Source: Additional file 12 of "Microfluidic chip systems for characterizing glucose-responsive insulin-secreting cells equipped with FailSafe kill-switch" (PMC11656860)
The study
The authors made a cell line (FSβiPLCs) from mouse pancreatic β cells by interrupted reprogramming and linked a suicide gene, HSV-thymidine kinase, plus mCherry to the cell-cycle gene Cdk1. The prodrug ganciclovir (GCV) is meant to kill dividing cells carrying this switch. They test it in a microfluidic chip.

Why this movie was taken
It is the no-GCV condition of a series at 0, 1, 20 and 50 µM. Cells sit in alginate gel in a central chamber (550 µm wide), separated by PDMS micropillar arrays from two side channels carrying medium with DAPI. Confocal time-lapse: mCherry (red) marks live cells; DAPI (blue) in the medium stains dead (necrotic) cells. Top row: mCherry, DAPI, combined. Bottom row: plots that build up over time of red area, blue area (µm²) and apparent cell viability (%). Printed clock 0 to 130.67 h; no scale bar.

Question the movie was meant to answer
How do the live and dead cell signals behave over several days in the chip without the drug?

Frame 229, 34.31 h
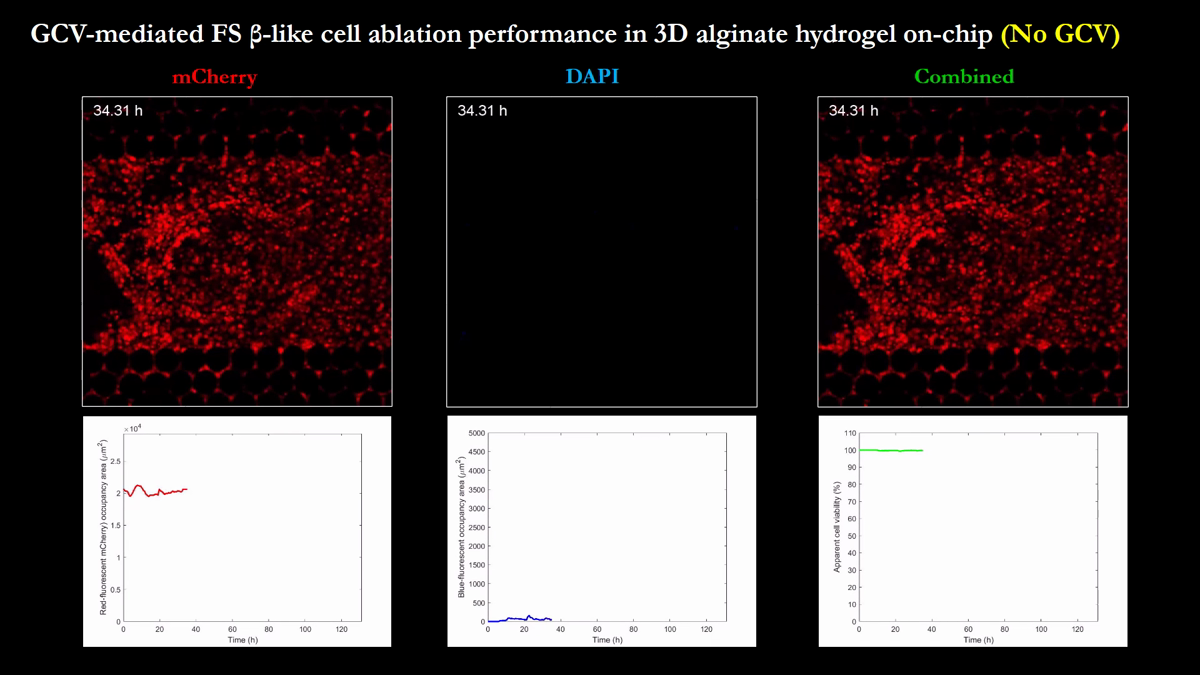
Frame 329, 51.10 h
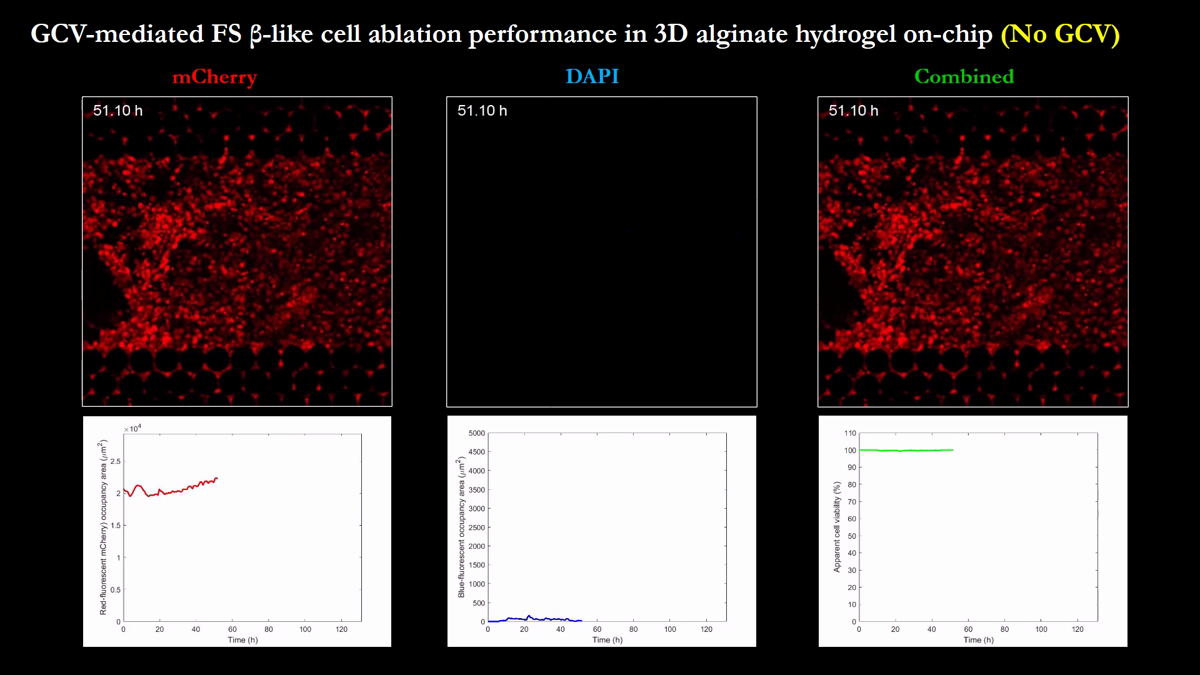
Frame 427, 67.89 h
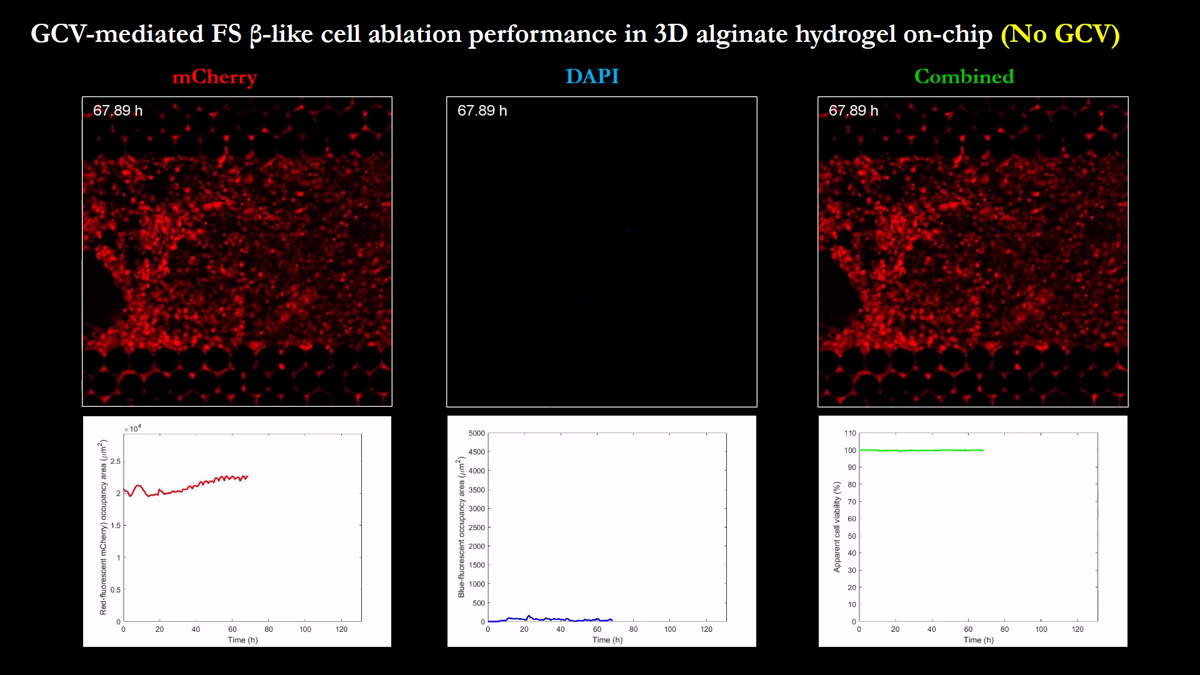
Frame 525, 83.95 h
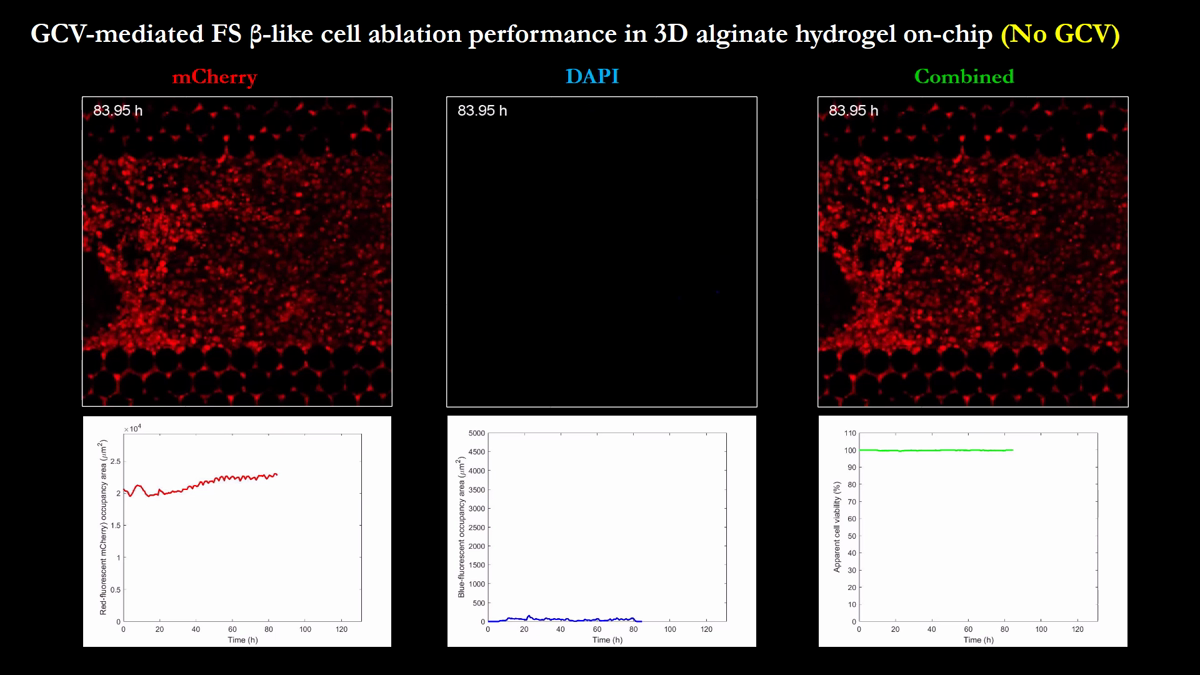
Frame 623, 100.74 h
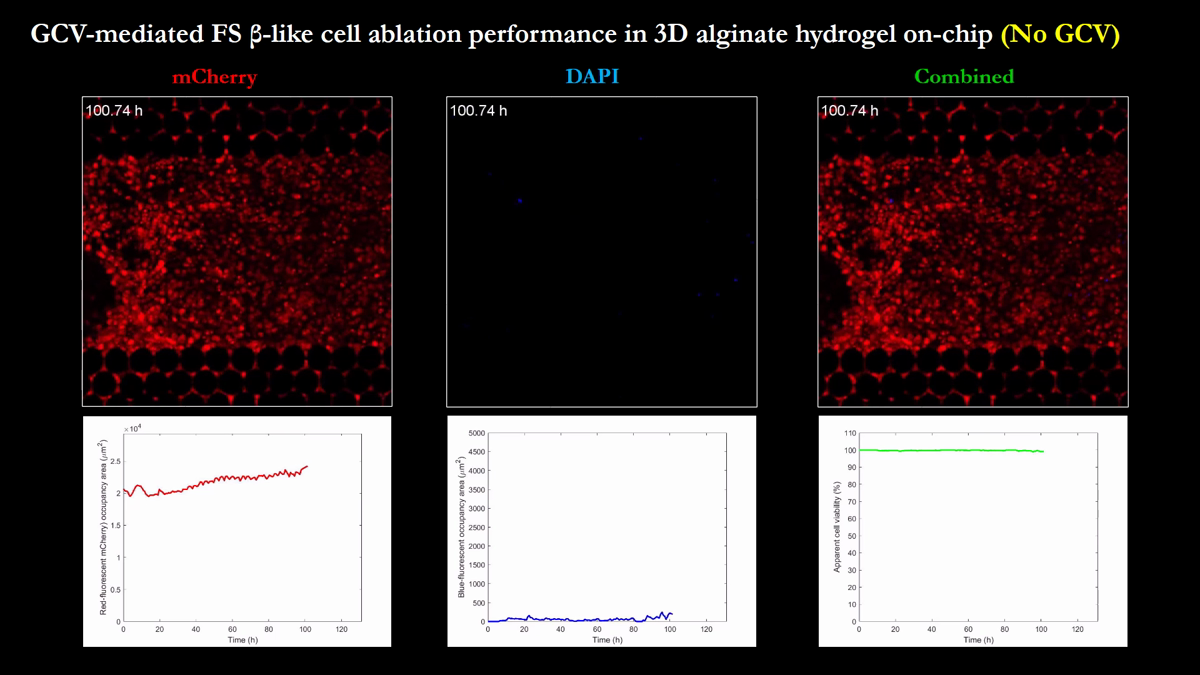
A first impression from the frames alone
A ragged cell-poor pocket becomes a smooth concave front and closes by about half. Seen: the pocket starts as an irregular wedge with loose cells. By about 34-44 h it has a sharp edge, and from about 60 h a smoothly curved one. The edge then moves inward as a continuous front until about 117 h and stops. Bordering cells stay bright and packed. Established: alginate without adhesion ligands gives mammalian cells little grip, so a coherent advancing front is not expected from crawling. Inference: the smooth arc suggests a tension- or pressure-shaped interface. Candidates are a proliferating mass pushing into a gel-free or liquid void, a cohesive tissue edge rounding up, or a trapped gas bubble slowly dissolving through PDMS and drawing gel and cells in behind it. The bubble option would turn apparent growth into mechanics and is not addressed in the background.

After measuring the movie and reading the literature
Cells slowly fill a gap from one corner
In one field of a drug-free chip, a dark gap among gel-embedded mouse cells lost roughly 40-55% of its visible area over about three days, mostly because one corner beside the pillars filled with cell signal; why it filled was not tested.

This is one gap, in one field, in one of four movies, and its cause is untested: there are no beads, brightfield, depth stack or division marker.

In the drug-free chip, beta-like cells lie packed in alginate between two walls of pillars. A dark, cell-poor gap sits at the left edge of the image, which cuts it off; we do not know its full size or whether it marks the chamber's end.

The gap really shrinks. Visible area falls by 40-54%, depending on method and starting frame, against fixed pillars. But the first description needs correcting. For about 50 h nothing closes. The edge then advances at about 0.57 µm/h until about 117 h and stalls. It is not one front: the upper edge moves 0-17 µm, the lower corner by the pillars 65-85 µm. The outline smooths, but its arc does not tighten steadily.

A further test located the filling. Of 24 equal boxes covering the chamber, the lower corner ranks first for gain in red signal and in resolved spots (12 to 30), whatever threshold is used; 65% of the lost dark area lies in the lower rows. Cells behind the front mostly moved only 3-14 µm. So the corner was mostly newly occupied, not overrun by a sliding mass. Against this, two windows at the very rim moved 26-34 µm, and no box outside the corner gained more than three spots, so general growth is not visible.

Local accumulation by division, rearrangement or spreading is the best explanation (about 55%). Division is plausible because about 70% of untreated cells carry Ki67 in culture, but that was not measured here. Cells entering the optical plane from another depth cannot be excluded. A full-depth gas bubble is unlikely: cells lie inside the gap and its haze rises while pillars stay black. Gel movement is real in this system: contents slid 27 µm at 1 µM and 132 µm at 50 µM past fixed pillars, but only 5 µm at 20 µM. In the drug-free chip it could supply at most about a third of the advance.

Fig. 3 and the supplements opened show viability, device and Ki67 data, not this gap. Uneven filling and smoothing of concave spaces is known in bone-cell pores, growth-driven gap closure in monolayers, and integrin-independent entry into alginate. What is left is a single local event of a familiar kind, and a caution that single-field red area can reflect gap filling and gel creep.

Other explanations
1. Cells entering the optical plane, depth change or scattered light, about 18%. For: pocket background jumps about 4 to 8 near frame 645; refocus steps exist. Against: spot gain holds under local-contrast thresholds and is confined to 1 of 24 boxes. Needs a depth stack; not available.
2. Gel creep as main driver, about 15%. For: contents slide leftward in 2 of 3 other chips, 132 µm at 50 µM where cells are dying; main movie 10-14 µm leftward mid-chamber by flow; two rim windows moved 26-34 µm. Against: phase correlation gives only about 3 µm net, and the upper edge hardly moved. Supplies at most about a third of the mean advance. Needs beads.
3. Gas bubble dissolving through PDMS, about 6%. For: smooth edge; bubbles are common in such chips (abstracts). Against: cells inside the pocket and rising haze, which argue against a full-depth gas pocket but not a partial-depth one; uneven closure. Needs brightfield.
4. Supracellular tension, about 6%. For: smoothing of a concave edge. Against: straight upper rim barely moves. Needs myosin inhibition.

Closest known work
Nearest opened: PMC3350529: bone-forming cells fill concave regions of rigid pores first, and the interface in semi-circular channels flattens with time. Same: uneven filling of a concavity with smoothing. Different: adhesive rigid scaffold, matrix deposition, four weeks, controlled shapes.
PMC13404738 (opened; preprint): large gaps in epicardial monolayers close mainly by growth-driven compression. Same: slow gap filling over days. Different: adherent 2D layer; traction and proliferation tested.
PMC4195729 (opened): HEK293 and U87 cells enter ligand-free 0.5% alginate independently of integrins, via ROCK and myosin. Weakens the premise that crawling in alginate is unexpected; here alginate is 1.8% and cells differ.
PMC4309897 (abstract only): tension closes non-adherent epithelial gaps. PMC4835808 (abstract only): cells in undegraded alginate proliferate poorly.
Left as new: only that one such event occurs with these cells in this chip.

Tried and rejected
Stage drift: rejected. Brightness alone inflating spot counts: rejected by several absolute and local-contrast thresholds. Refocus steps as full cause: about 5 µm only. Single shrinking circular front: rejected. Creep as full cause: too small. Block matching rounds to whole pixels and underestimates slow motion; its two large rim values are reported as counter-evidence. Flow inside the empty pocket ignored, no texture. Dense flow in the 20 µM movie unreliable: pillars appeared to move -48.6 µm in y; only phase correlation used there. Other voids in the field: the upper one's dark area fell from about 12,500 to 8,300 µm², the middle one from about 4,300 to 2,800, but the far-right control's dark area rose because the threshold follows rim brightness, so these are weak support only.

